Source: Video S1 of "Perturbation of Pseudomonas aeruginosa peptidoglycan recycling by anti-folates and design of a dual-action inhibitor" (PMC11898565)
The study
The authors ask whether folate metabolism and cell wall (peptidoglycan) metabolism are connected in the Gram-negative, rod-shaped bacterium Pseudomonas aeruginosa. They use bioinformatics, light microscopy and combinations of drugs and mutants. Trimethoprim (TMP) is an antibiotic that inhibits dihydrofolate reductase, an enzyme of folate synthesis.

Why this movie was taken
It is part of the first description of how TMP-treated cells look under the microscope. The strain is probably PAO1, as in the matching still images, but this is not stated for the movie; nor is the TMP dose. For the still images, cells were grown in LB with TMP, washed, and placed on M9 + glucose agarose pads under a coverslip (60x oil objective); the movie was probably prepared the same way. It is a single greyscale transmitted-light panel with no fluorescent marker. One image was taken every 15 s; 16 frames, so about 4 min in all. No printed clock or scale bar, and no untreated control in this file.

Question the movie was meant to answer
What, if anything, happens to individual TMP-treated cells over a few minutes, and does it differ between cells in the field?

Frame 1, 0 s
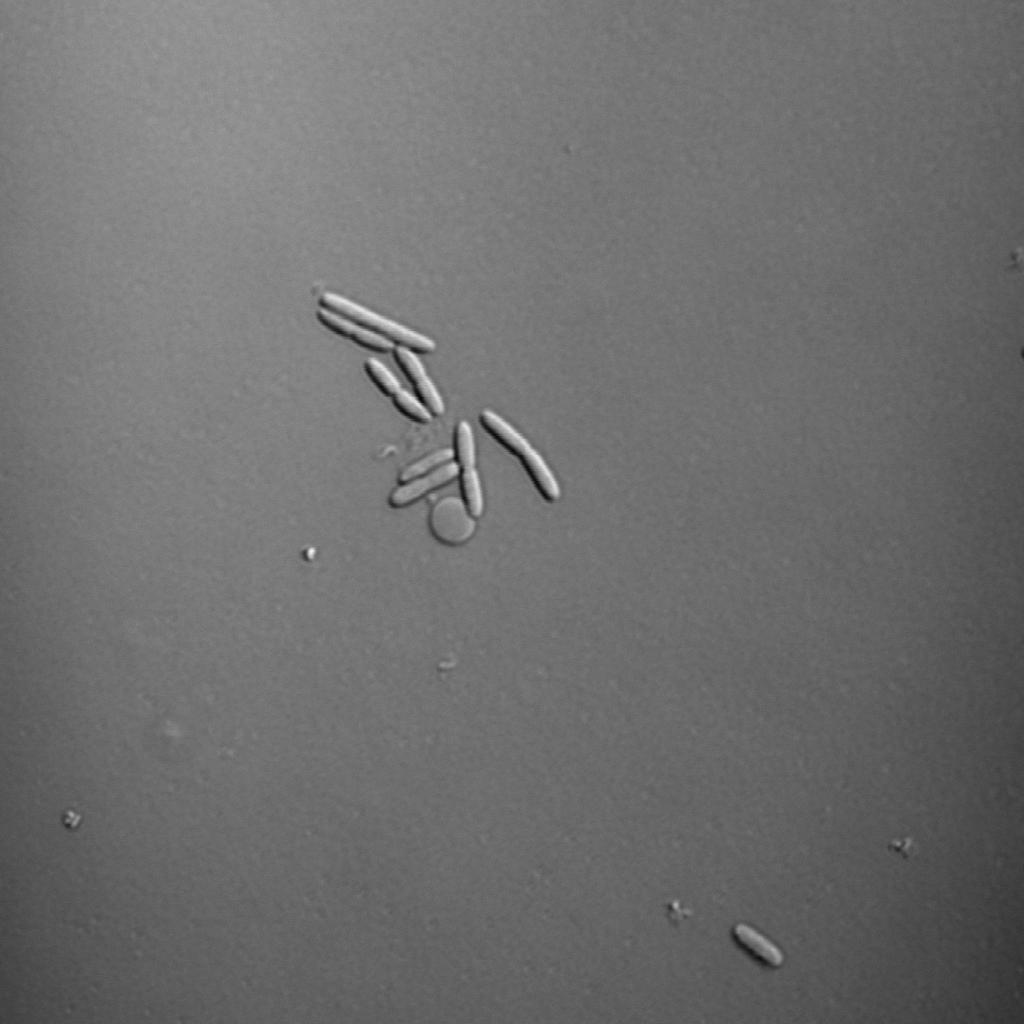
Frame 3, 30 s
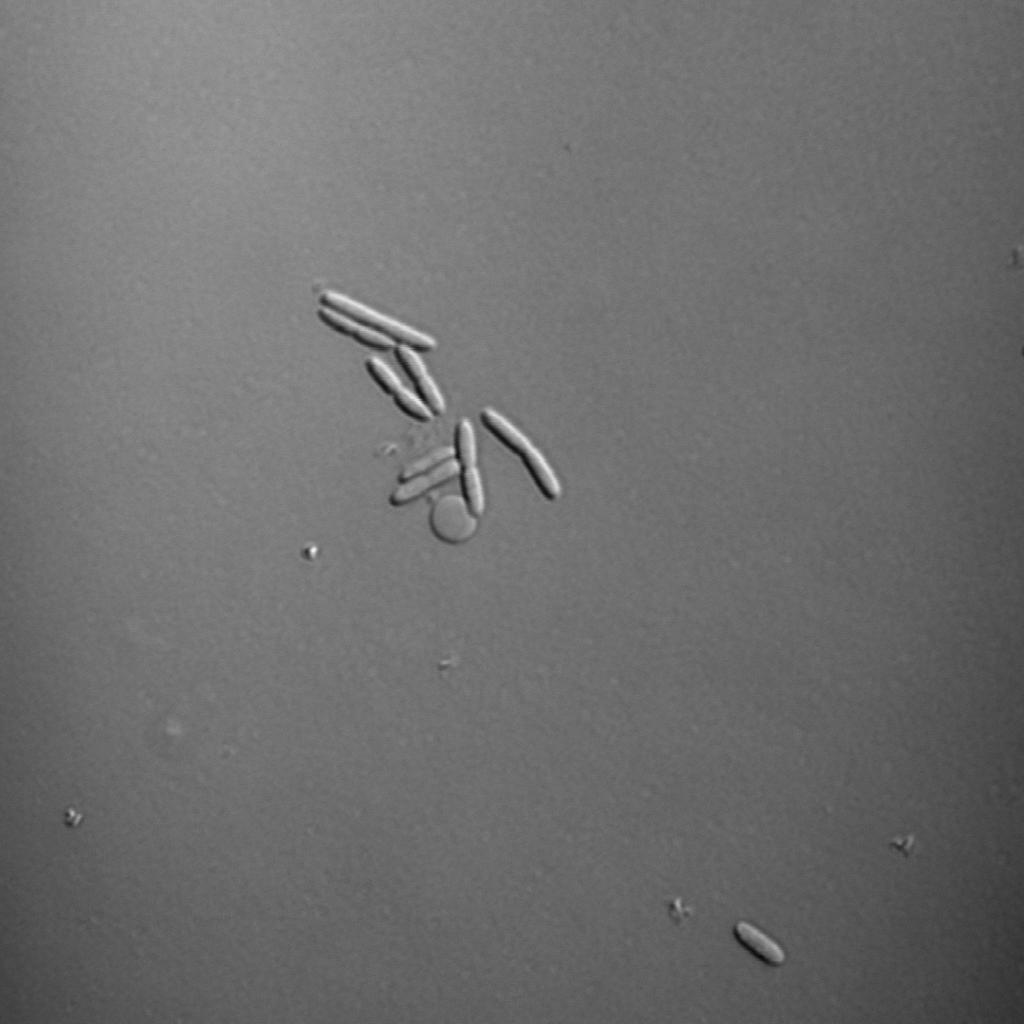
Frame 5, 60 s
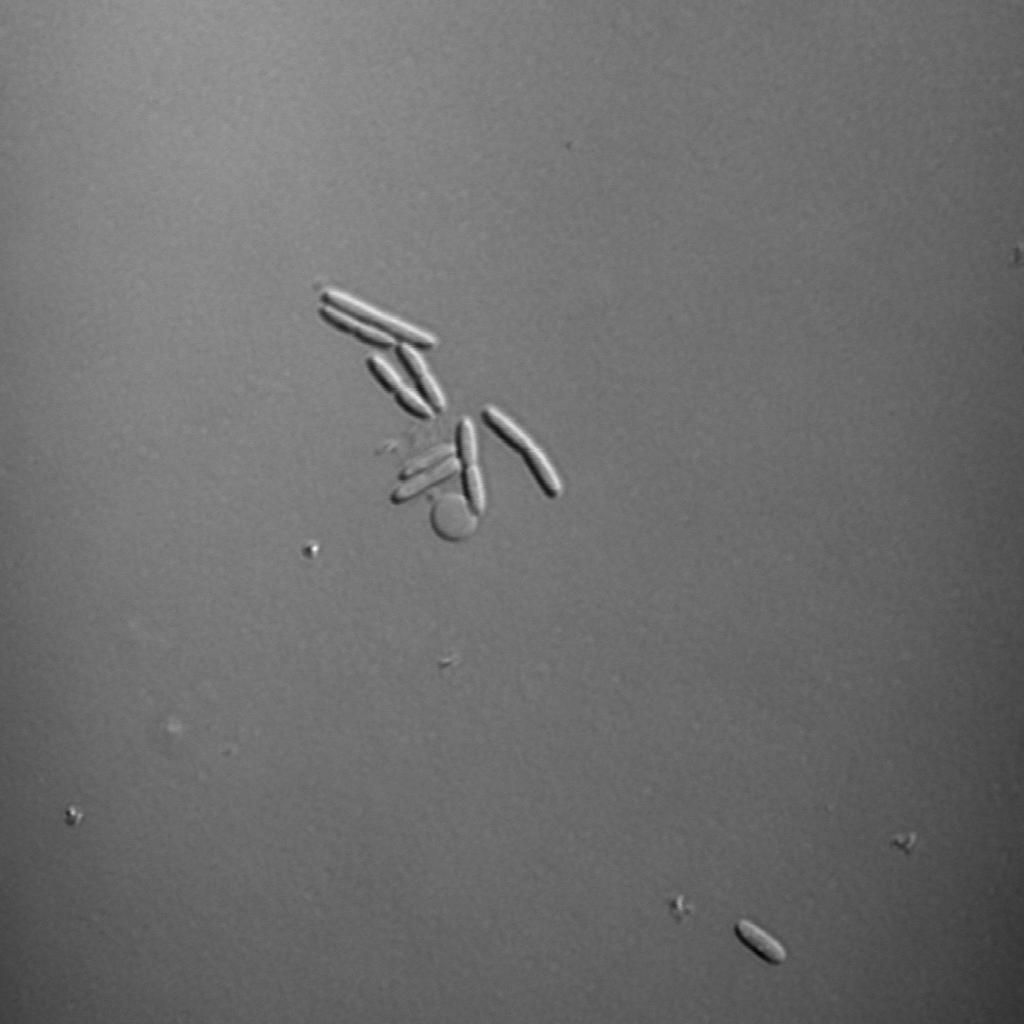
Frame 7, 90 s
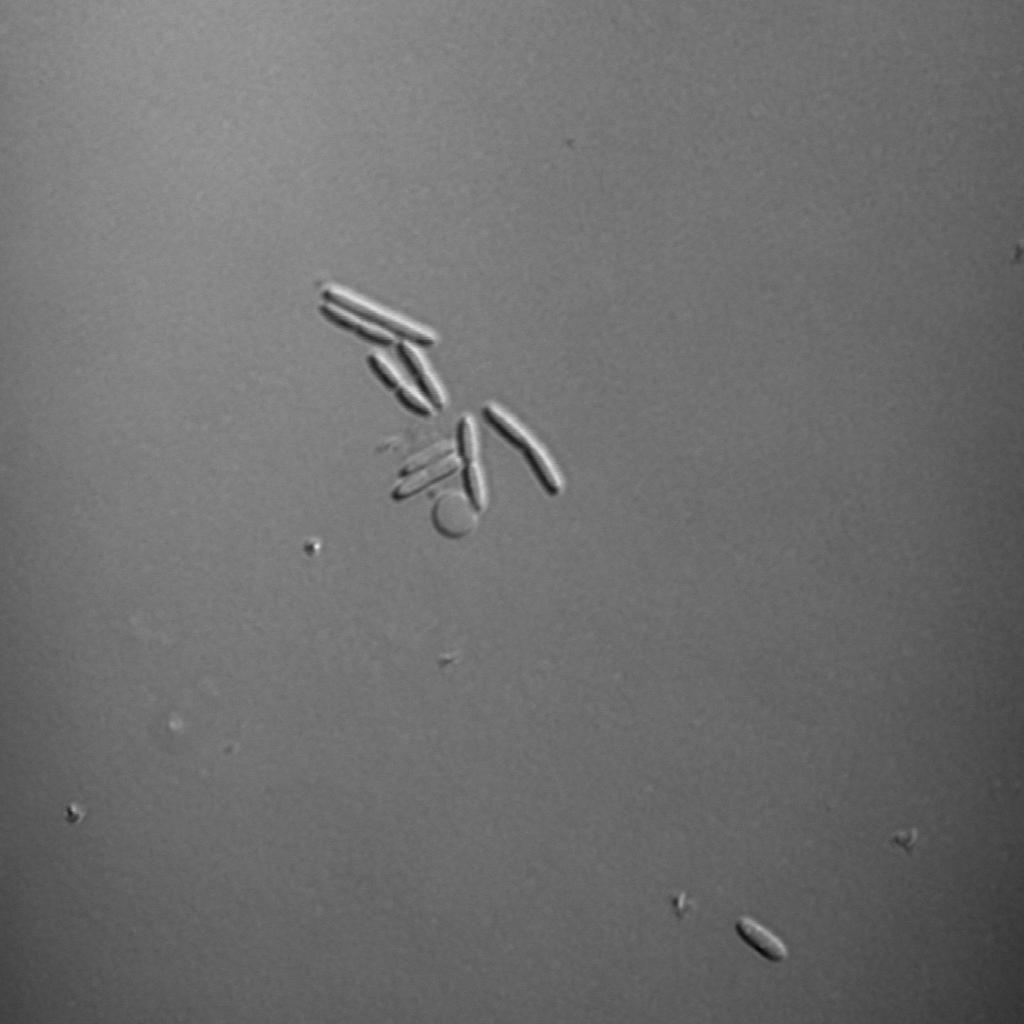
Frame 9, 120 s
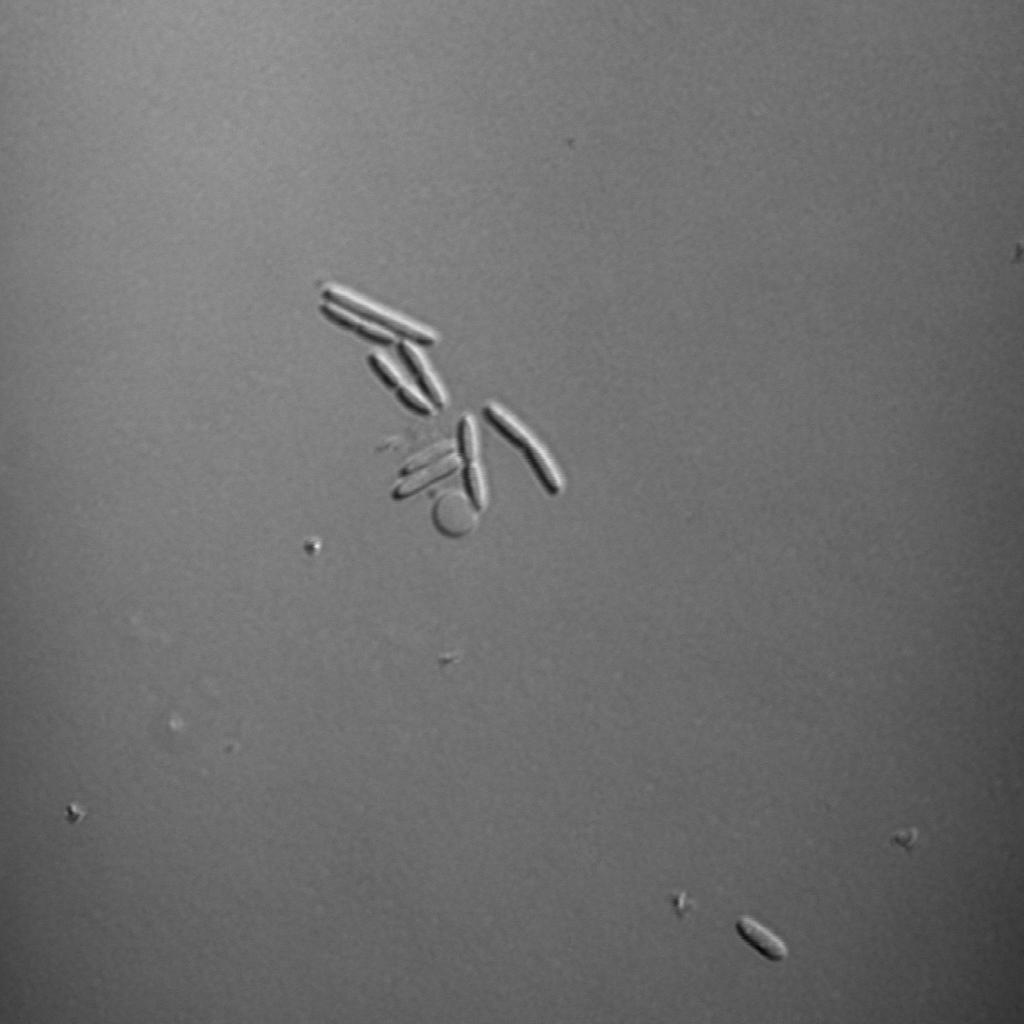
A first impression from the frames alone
Shape loss and lysis are separated by at least 165 s: a metastable wall-deficient state. Frames: the cell is already round at 0 s and stays intact through 165 s. Established: in the P. aeruginosa biofilm work cited in the notes (PMC4834629), most round cells burst within a minute and a minority lasted longer. Inference: loss of wall restraint and membrane rupture are two steps. The persistence may reflect a stronger outer membrane, an osmotically mild pad, or slower, incomplete wall loss rather than rapid endolysin digestion. That makes the lifetime of the round state a possible clue to mechanism.

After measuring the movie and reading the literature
Round trimethoprim-treated cell stays intact, then bursts
One trimethoprim-treated bacterium, already ball-shaped when filming began, kept its outline for at least 165 seconds and then burst within one 15-second gap; round cells of this species are already known sometimes to last this long, so the delay does not tell us how the wall failed.

This rests on one round cell in one movie. No dye, wall label, mutant or filmed conversion exists here, so membrane integrity, wall loss and cause are untested.

Among nine trimethoprim-treated Pseudomonas aeruginosa rods, one cell is already a ball in the first frame. It stays a ball through 165 s and has collapsed by 180 s, leaving a ragged remnant. Rim contrast holds at 42-44 grey levels for twelve frames, then drops to 11. No rod bursts. The ball's apparent shrinkage follows focus, since rods lose and regain contrast at the same frames. After correcting for focus, neither interior nor rim contrast drifts before the burst.

Some measurements cut the other way. The ball is paler than an isolated rod despite its greater width, so dilution or partial leakage is possible. Two pale rods lose contrast slightly beyond the focus correction, so they may not be unchanged. The touching rod shifts 1.3 px at the burst, but focus alone moves edges by up to 0.9 px, so that is only suggestive.

The reader's first inference, that shape loss and rupture are separable, is supported for this cell. "Wall-deficient" is inferred from shape. The second, that the lifetime points to mechanism, is not supported. In the biofilm study the reader used as a contrast, 86% of 150 bursting round cells lasted under 60 s, yet 12 others lasted at least 10-45 min. Dye stayed out until bursting, and explosive lysis depended on the Lys endolysin. A lifetime above 165 s is within that range. Sampling also favours long-lived balls: by the published bins at least 63% of round-cell time belongs to cells lasting 60 s or more, though only 21% if the 12 very long ones are left out.

Two routes to wall failure stay open. The source paper finds that trimethoprim raises a wall-recycling intermediate about fourfold in bulk culture, and also notes that trimethoprim can induce SOS. SOS-inducing levofloxacin gives spheroplasts and explosive lysis in this species, both absent without recA. The movie cannot choose.

The source paper reports the round cells, their dose dependence and the burst, but I found no lifetime or conversion. Searches found no published lifetime under trimethoprim. What is left as new is one lower bound. Filming conversion in wild type, lys and recA strains, with a dye, would settle the question.

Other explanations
1. Already a permeable or partly leaky ghost. For: paler than rods, no dye. Against: rim and interior steady for 165 s, then most of both lost in one interval; the neighbour's small shift is weak support. About 12%. A partly leaky cell is not excluded.
2. Slow or incomplete wall loss from disturbed wall recycling (the reader's suggestion). For: trimethoprim raises the recycling intermediate GlcNAc-anhMurNAc about 4-fold and lowers UDP-MurNAc precursors (Extended Data Fig. 9), in bulk culture. Against as an inference from lifetime: long-lived round cells are also known in the endolysin-linked setting. Open, about 40% as the cause.
3. SOS-induced pyocin endolysin. For: the source says trimethoprim can induce SOS; levofloxacin gives spheroplasts and explosive lysis that are absent in recA mutants; lys deletion strongly reduces explosive-lysis DNA release. Against: untested under trimethoprim here. Open, about 45% as the cause.
4. Outer membrane or mild pad sets the lifetime. Outer-membrane support of wall-less cells is shown in Enterobacter cloacae. Untested here.
5. Bubble or debris. Against: collapses to a membrane-like remnant; similar bodies in Fig. 1D. Under 3%.
6. Slow deflation. Rejected: radius follows focus.
Rivals 2-4 concern cause and can coexist with the main reading.

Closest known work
Nearest, PMC4834629 (opened): P. aeruginosa rods round up in under 5-10 s, then stay intact for a variable time before bursting; 86% of 150 burst within 60 s, 12 others lasted at least 10-45 min; dye excluded until burst; Lys endolysin needed. Differs: biofilm; stressors ciprofloxacin and mitomycin C, not trimethoprim. Left as new: one lower bound (165 s) under trimethoprim.
PMC10896071 (opened): PAO1 and PA14 on pads under levofloxacin form spheroplasts before explosive lysis; absent in recA mutants. Differs: drug, stationary-phase cells.
PMC8853513 (opened): wall-deficient E. cloacae spheroplasts persist by outer-membrane support under meropenem. It cites PMC4023726 on spherical P. aeruginosa tolerating carbapenems, which could not be opened.
PMC11898565 (source, opened): round cells and lysis under trimethoprim, no timing.
PMC8131026 (not opened, listed): holins in Lys-mediated DNA release.

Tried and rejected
Radius trend as deflation: follows focus. Gradual loss of sphere contrast before bursting: none found after focus regression. DIC mass of the remnant: rejected, contaminated by the neighbouring rod. Inverse-filter phase maps: streaked, not used. Searches for a published trimethoprim round-cell lifetime found none, within open titles and abstracts only.

